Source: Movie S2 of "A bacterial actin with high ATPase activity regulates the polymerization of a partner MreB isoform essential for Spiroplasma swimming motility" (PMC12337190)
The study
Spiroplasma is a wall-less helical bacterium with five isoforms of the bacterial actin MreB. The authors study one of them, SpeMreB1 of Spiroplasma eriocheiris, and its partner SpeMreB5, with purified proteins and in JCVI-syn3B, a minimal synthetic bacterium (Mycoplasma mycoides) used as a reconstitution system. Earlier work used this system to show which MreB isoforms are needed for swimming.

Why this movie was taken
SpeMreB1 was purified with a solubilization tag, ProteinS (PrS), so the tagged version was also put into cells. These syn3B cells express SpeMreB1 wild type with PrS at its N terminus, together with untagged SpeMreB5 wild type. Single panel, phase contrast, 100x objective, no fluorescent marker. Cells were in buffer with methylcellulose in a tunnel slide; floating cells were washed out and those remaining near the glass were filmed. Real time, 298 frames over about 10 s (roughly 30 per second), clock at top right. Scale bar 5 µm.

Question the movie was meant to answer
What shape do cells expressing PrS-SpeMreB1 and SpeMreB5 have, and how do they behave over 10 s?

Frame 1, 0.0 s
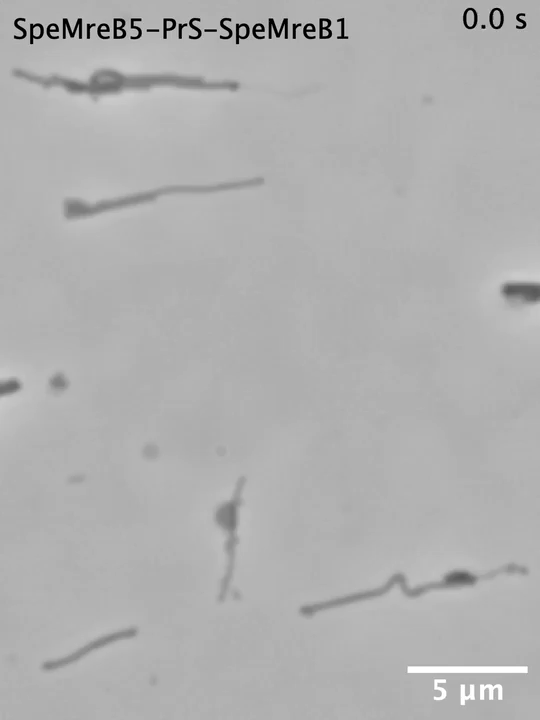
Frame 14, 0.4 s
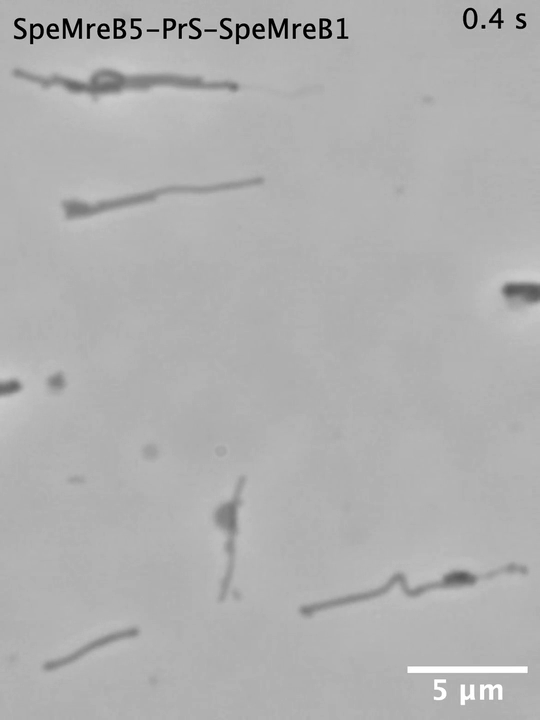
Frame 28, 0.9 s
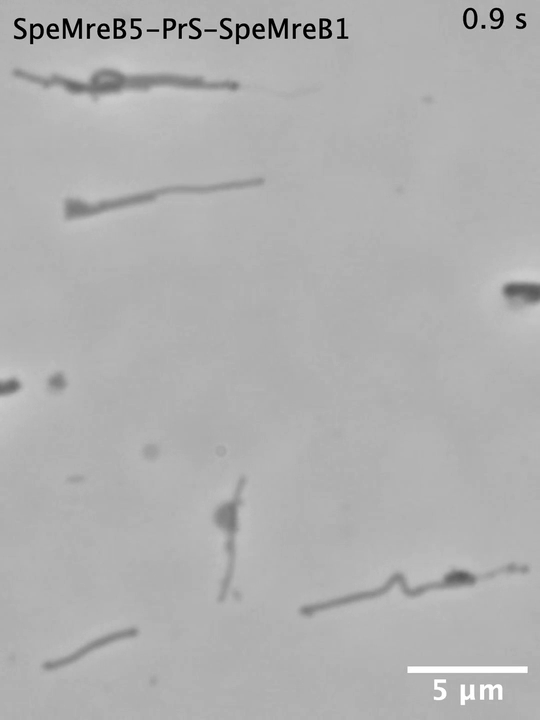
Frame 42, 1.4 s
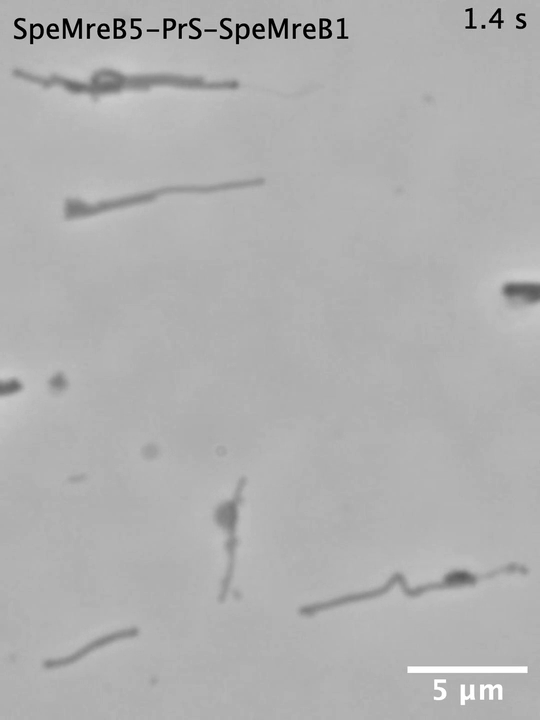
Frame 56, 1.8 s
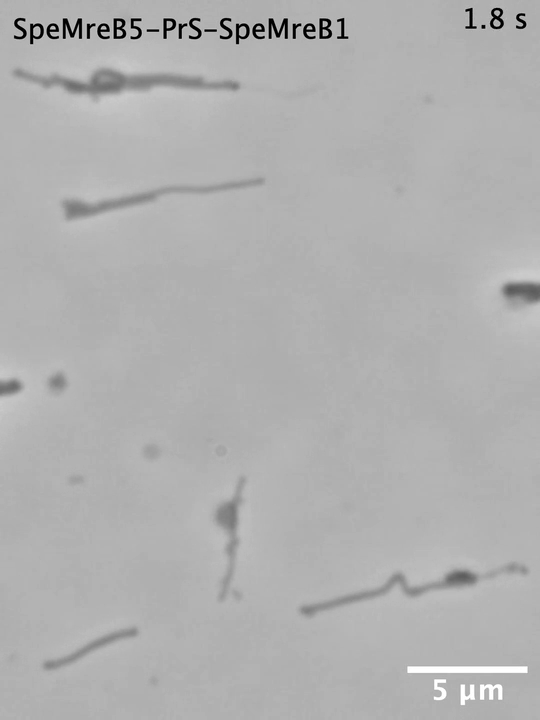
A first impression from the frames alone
Two lateral beads slide independently along opposite flanks of a still filament and pass without merging. Seen: one bead moves about 0.7 µm in the first 0.3 s, rests against the swollen body, returns by about 1.3 s, jumps about 0.45 µm near 2.6 s past its partner, and keeps reversing. Its partner makes a separate excursion of about 0.4 µm near 9.0 s. The strand keeps its line. Established: swellings spanning the whole tube could not pass each other. Inference: these are blebs or attached vesicles moving in fluid membrane over a fixed, perhaps MreB-braced, core. The background predicts shape and motility and does not mention mobile lateral bodies, so the system may separate a fluid envelope from a rigid core.

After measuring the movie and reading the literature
Tiny specks slide along still bacterial filaments
In one wall-less bacterial filament, two tiny specks shuttle independently along opposite sides while the filament stays still; one loose speck in the companion movie lands on a different filament and slides along it, so loosely held particles are a simpler reading than a fluid coat moving over a rigid core, but what the two specks are was not tested.

What the beads are could not be tested: there is no dye, marker or ATP control, and the whole sample is two beads on one cell, plus one loose speck in the other movie.

The movement itself is real. On the upright, non-swimming cell of Movie S2, one dark bead sits on each flank of the strand below a swollen body. The right bead runs 0.6 µm up to the body in four frames, returns by frame 40, pauses, slips past its partner near frame 80 and keeps reversing. The left bead makes slower moves, the last 0.46 µm over frames 258-275. Step correlations are low (0.13 overall, 0.24 late in the movie at one frame's lag). Body, neighbouring particle and strand hold still to 12-15 nm, the opposite edge stays straight, and darkness lost from the strand is gained by the body region. Drift, bending and fading are therefore excluded.

Movie S1 offers a clue. In the E275R panel one speck arrives from open medium, stays on a strand for frames 184-231 while moving 1.95 µm along it, goes about 1 µm away, and returns. Free diffusion makes the first stay unlikely (0.0016 for a 0.35 µm band, 0.03 for 0.5 µm), though the event was chosen after being seen. Loose specks drift in all three panels, including cells without MreB. So material from outside can travel along such a strand without the PrS tag.

That makes loosely held outside particles my first choice for the S2 beads, at about 60%. Three results go against it: the S1 speck is hardly slowed on the strand, while the S2 beads are 8-35 times slower; neither S2 bead leaves in 10 s; and there is one landing only. Blebs of the cell's own membrane remain at about 30%.

The first reader's fluid envelope over a rigid core meets a contrary measurement. A body diffusing freely round a tube this thin should change flank within 10 s, yet neither bead does; simulations keep the right bead on its side in at most 0.03% of runs for radii up to 0.155 µm. Something confines each bead to its side: a groove against the glass, or a track. Neither was tested. Methylcellulose could press particles there, which is inference.

The passages I read report elongated, non-swimming cells; Fig. S5 shows another cell. Nearest opened work is vesicles riding neurites. What is left as new is small: sliding specks on wall-less bacterial strands. A membrane dye, or inert beads with and without methylcellulose, would decide.

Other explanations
1) Blebs or vesicles continuous with the cell membrane: about 30%. For: 0 of 2 beads detach; beads sit beside a swollen body; much slower than the loose speck. The first reader's version (fluid envelope free to flow over a rigid core) fails a test: with the measured D, isotropic diffusion round a tube of radius 0.1-0.155 µm would keep the right bead on its flank for 10 s in 0-0.03% of simulations and the left in 0.05-3.5% (at 0.25 µm: 0.3-8% and 32%). So blebs would need tracks or glass to confine them. The same test counts against an attached particle free to roam all round.
2) Active ATP-driven transport: about 5%. The 0.6 µm run in 4 frames and stop-and-go pauses leave it open; nothing requires it, and motion reverses. ATP depletion was not done.
3) Travelling kink or wave of the strand: about 3%. Opposite edge straight, spine sd 15 nm.
4) Drift, focus or codec: about 2% for the motion itself; fixed references at 12-15 nm. The codec can affect pause lengths.

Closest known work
Nearest opened: PMC8275823 (passages), vesicles from astrocytes move back and forth with stop-and-go on neurites. Same: small bodies riding a thin cell process. Differs: neurons, minutes, identity known, linked to actin and prion protein. Left as new: only that such sliding is seen, once as a pair and once as a landing, on wall-less bacterial strands.
PMC9663586 (opened passages): M. capricolum with MreB1/MreB5, internal vesicles by electron microscopy, no motion.
PMC13310577 (opened): MreB5 stays in place in syn3B with MreB4; compatible with a static core, different pair, no surface bodies.
PMC9710875 (opened passages) and PMC13310574 (opened passages): syn3B swimming and review; no mobile beads in passages read.
PMC6334941 (not opened, abstract): theory for solid bodies inside membrane tethers.
Bead movement on Leptospira: lead from memory, not returned by searches, untested.

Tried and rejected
Drift and focus, kink, fading or merging: rejected. First tracker was pulled between flanks and gave a false 0.4 µm jump of the left bead near frames 265-266; replaced. S1 scale misread; their degraded-image test and D values discarded, corrected in a check (66 px). Stray S1 point at frame 268 removed in a check (second-visit range is 0.97 µm, not 1.57). Free diffusion round a fluid tube: rejected for the right bead, weakly for the left. Kymographs on other strands: no second sliding pair. Right nub near row 500 wobbles 0.18 µm, not counted.

